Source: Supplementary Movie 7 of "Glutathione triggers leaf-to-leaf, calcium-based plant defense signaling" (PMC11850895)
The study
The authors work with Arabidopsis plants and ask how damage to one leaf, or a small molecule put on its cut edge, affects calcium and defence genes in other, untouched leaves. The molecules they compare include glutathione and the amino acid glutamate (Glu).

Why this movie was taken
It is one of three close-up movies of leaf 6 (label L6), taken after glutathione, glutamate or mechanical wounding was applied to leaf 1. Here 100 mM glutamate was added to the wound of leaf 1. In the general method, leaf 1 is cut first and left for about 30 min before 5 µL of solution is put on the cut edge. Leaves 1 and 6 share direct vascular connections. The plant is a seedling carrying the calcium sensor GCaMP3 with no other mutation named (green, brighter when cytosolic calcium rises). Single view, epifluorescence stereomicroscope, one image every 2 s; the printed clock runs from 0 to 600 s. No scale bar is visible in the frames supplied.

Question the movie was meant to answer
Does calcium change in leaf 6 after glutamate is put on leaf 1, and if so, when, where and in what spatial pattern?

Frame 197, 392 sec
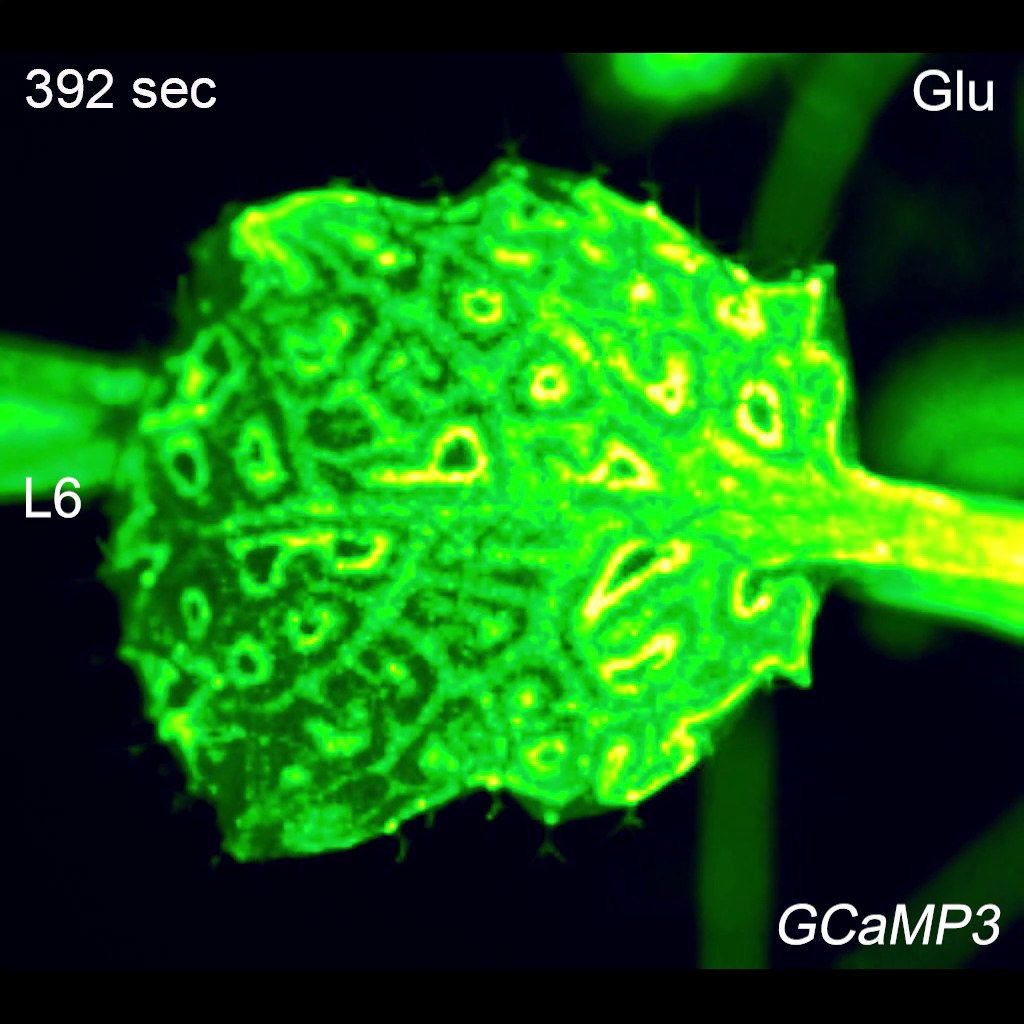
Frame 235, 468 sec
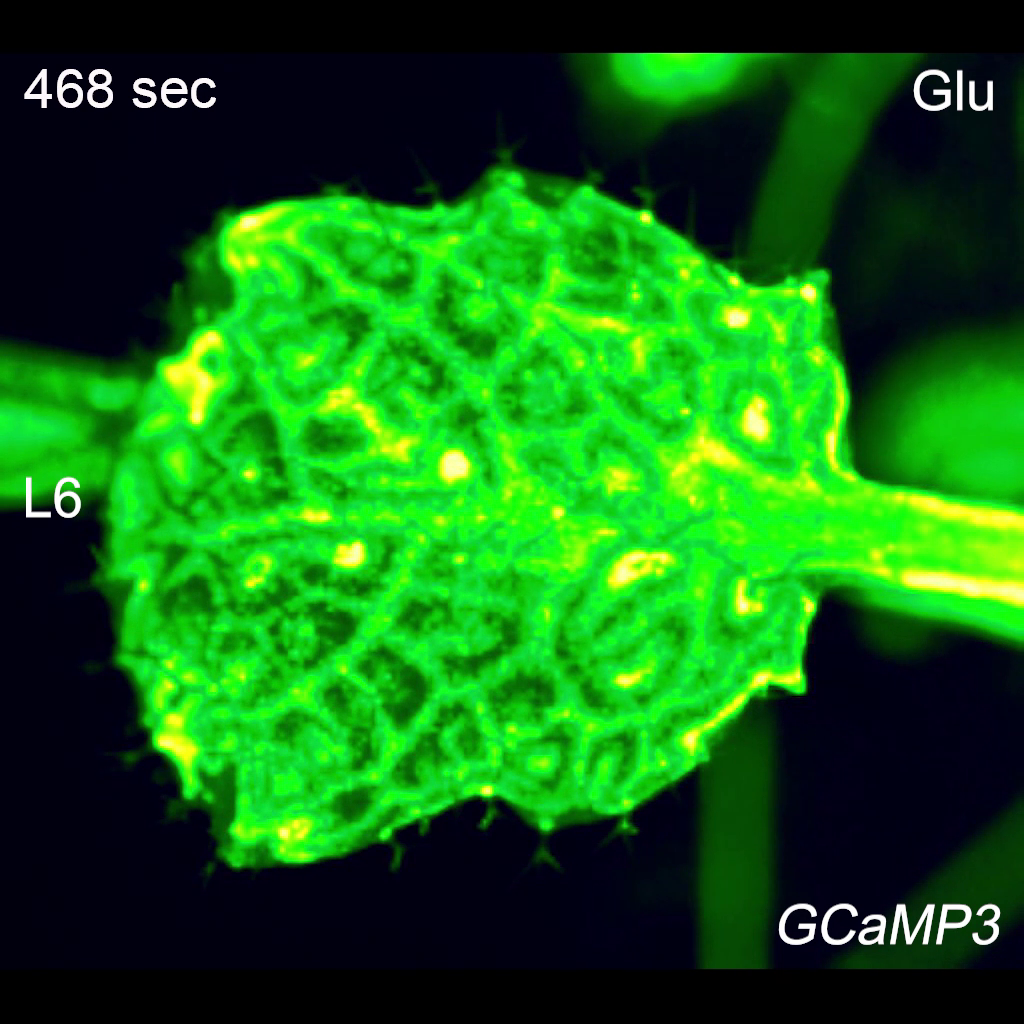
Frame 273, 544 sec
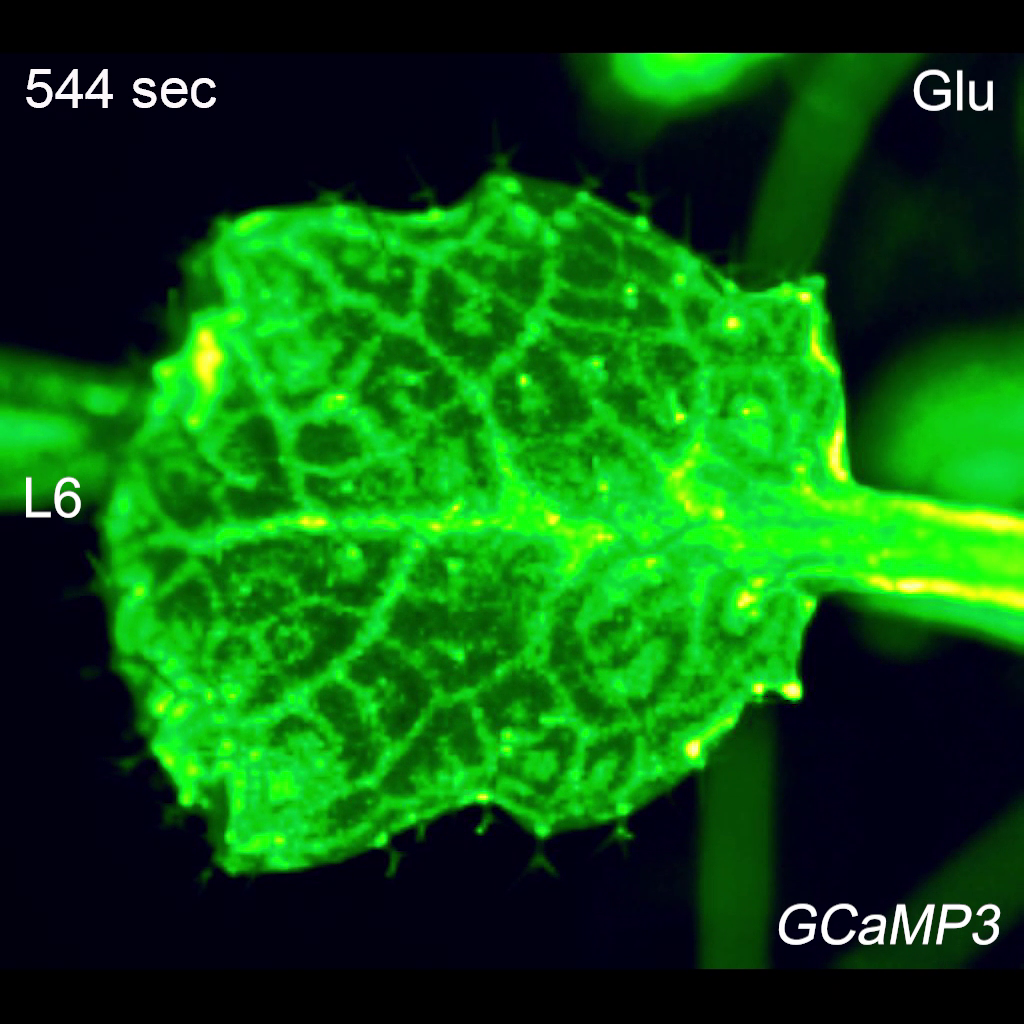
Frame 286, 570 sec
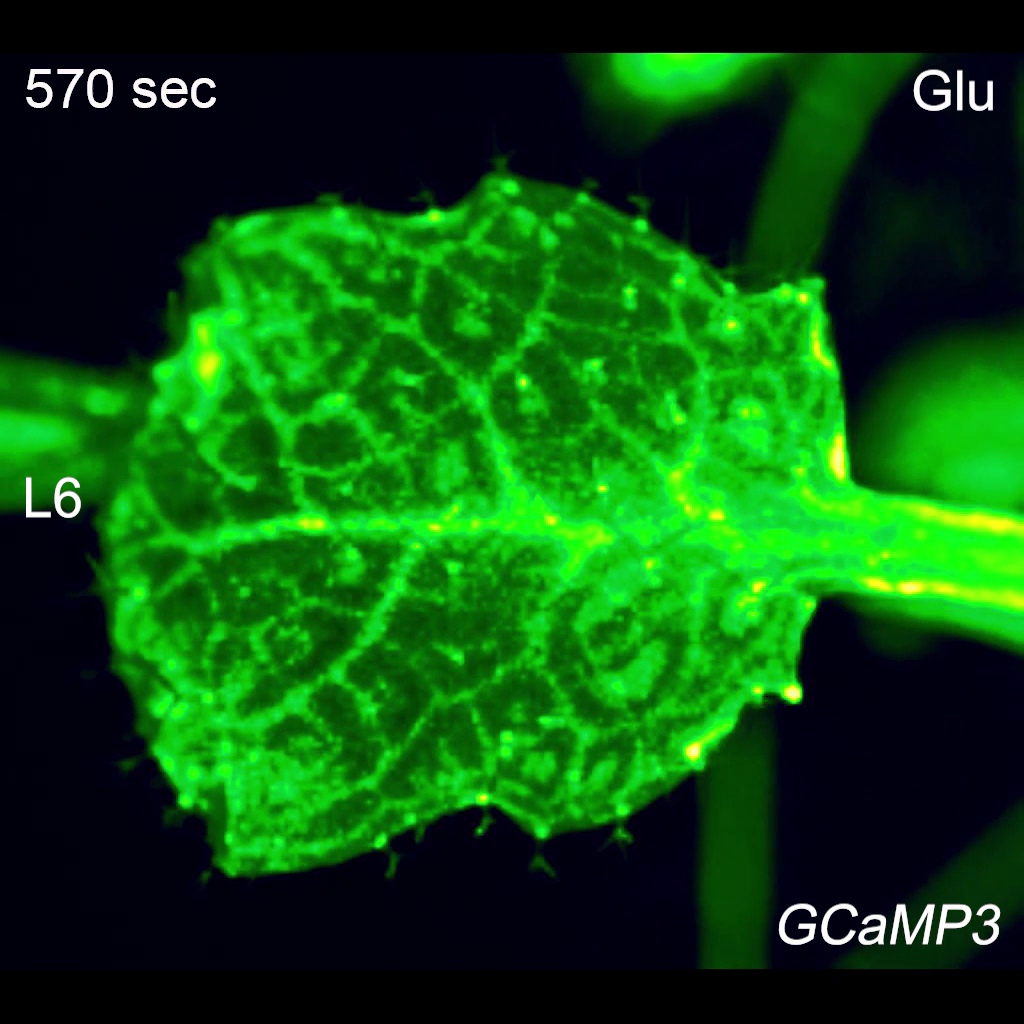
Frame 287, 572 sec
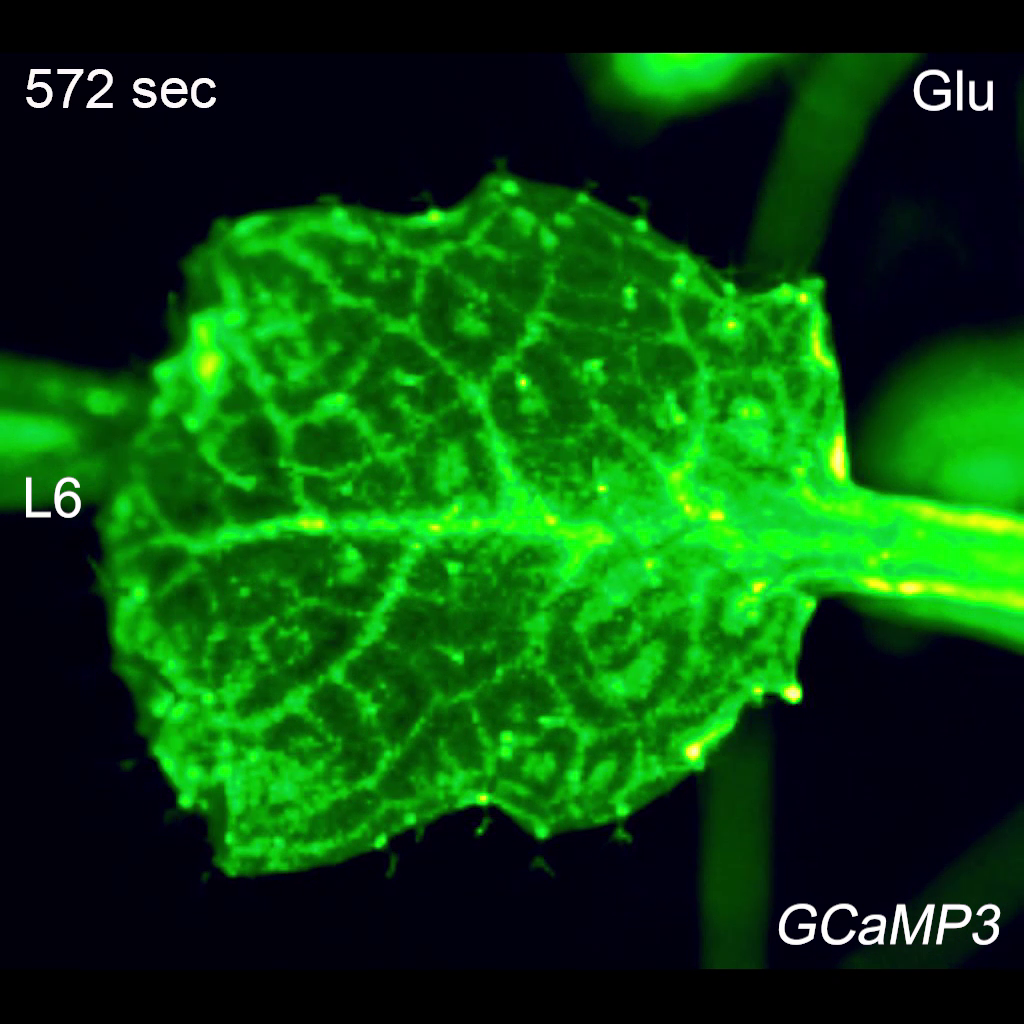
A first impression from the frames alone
Distal blade rises a second time while the basal half is still recovering. Seen: the distal blade darkens beside its veins to about 390 s, then distal veins and flanks brighten from about 400 s to about 468-480 s. The base keeps falling and no new front comes up from it. Inference: the tissue that recovered first regains excitability first and answers activator still present, or the tip makes or accumulates a secondary signal. A second signal that crosses a still-elevated base unseen is also possible.

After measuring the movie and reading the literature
Leaf tip calcium rises again after glutamate elsewhere
In the one glutamate plant filmed close up, the outer half of a connected leaf brightened with calcium, dimmed, and then brightened a second time; both wounded plants examined from the same paper also showed a second rise, but theirs was strongest at the leaf base.

The second rise is real, in the one glutamate leaf available. The first calcium wave lights the veins from about 245 s at the base to 258 s at the tip, fills the tissue between veins as shrinking rings, and fades, most strongly toward the tip. From about 390 s the distal veins brighten again and peak at 480-484 s.

The window hides an artefact. At 422-424 s the whole picture, stems and background included, steps up by 4 to 17 units. After correcting each frame with a tone curve from static objects, tip veins still rise from 142 to 199, against a resting level near 80. The rise exists on both sides of the step: 14-17 units before it, while references fall by about one, and 28-35 after it, in both leaf halves.

Two details change. Mid-blade veins rise too, by 18-45 units. And the base does not simply keep falling: its decline nearly halts at 390-415 s and then resumes, as if a smaller rise were laid over a slow decay. That reading is inference.

Direction is not established. Vein troughs suggest mid-blade to tip, but the lower half breaks the order, and the whole-tissue trough comes first at the tip. Ring closure and unequal decay could produce either order. My exponential fit could not separate decay from new rise.

In both wounding movies leaf 6 has a clear second rise, but largest at the base and smallest at the tip. Glutathione gives a weak one. These traces were not corrected for display jumps. None of the three shows the distal-weighted form. The authors plot a two-phase mean for wounding (Fig. 1g); their glutamate mean is single-peaked (Fig. 2c), and their stills of this movie stop at the ring stage.

The likeliest account is a second, slower phase seen as a peak only where the first has cleared. Against it, the blade end of the petiole shows no bump, and a whole-leaf second peak is absent from the glutamate mean. The first reader's idea, that early recovery restores responsiveness, stays possible; the wounding tips, which fall lowest yet rise least, speak against it. A contribution from the tip is also open. No cause was tested.

Bellandi and colleagues divide the response into a fast vein wave and a slow wave leaving the veins; veins firing twice is not in the passages I read. What may be new is the gradient toward the tip after glutamate: one plant, display-scaled video, a 600 s record.

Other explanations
1. Tissue that recovers first regains excitability and answers activator still present (first reader). For: rise larger where the trough is deeper; all-tissue trough earliest at the tip. Against: in 2 of 2 wounding movies the tip also falls lowest but has the smallest second rise (uncorrected). Refractoriness itself untested. About 22%.

2. Tip or margin makes or accumulates a secondary signal. For: last and among the largest rises are at the tip margin; all-tissue trough earliest at the tip. Against: mid veins are already rising over 384-398 s, at least as early as tip veins. About 15%.

3. Display step, focus, drift or the touching neighbour leaf as the full cause. For: real step at 422-424 s and drift. Against: rise before and after the step, in both halves, and after tone correction. About 3%; it does inflate uncorrected sizes.

4. Closing ring fronts inside areoles mistaken for a new rise. For: non-vein tissue contains collapsing rings, which may also set the all-tissue timing. Against: veins darken and brighten again on their own. About 5%.

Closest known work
Nearest: PMC11850895 (source, opened). Same leaf and reporter; two-phased wounding mean plotted, not resolved in space in what I read, and not shown for glutamate. Left as new: the distal-weighted second rise after glutamate, in 1 plant.

PMC9586480 (Bellandi 2022; passages opened): fast 'vascular' wave and slower 'distal' wave leaving the veins, for wounding, glutamate and salt. Differs: their second stage is the front entering non-vein tissue (the rings here); the passages read do not describe veins firing twice.

PMC12411437 (opened by keyword): spread from veins in systemic leaves; one passage returned, no second rise in it.

PMC10975207 (passages opened): electrical and aequorin signals; no second calcium rise in the passages.

PMC8442888: not in the open collection, unchecked. Toyota 2018 (Science): unchecked.

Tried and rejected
Constant-offset normalisation: rejected, the 422-424 s step depends on level; replaced by a tone curve from static pixels. Time of maximum slope as arrival time: rejected, the 426 s value is partly the step. Mid-to-tip front: no longer claimed, because vein and all-tissue trough orders disagree. Exponential extrapolation to reveal a hidden basal rise: does not discriminate. Petiole bump: first box off the petiole; retry clean only at the blade end, without a bump. Speed of the second phase: not claimed. Tone correction of the other movies: not done and no calls left.

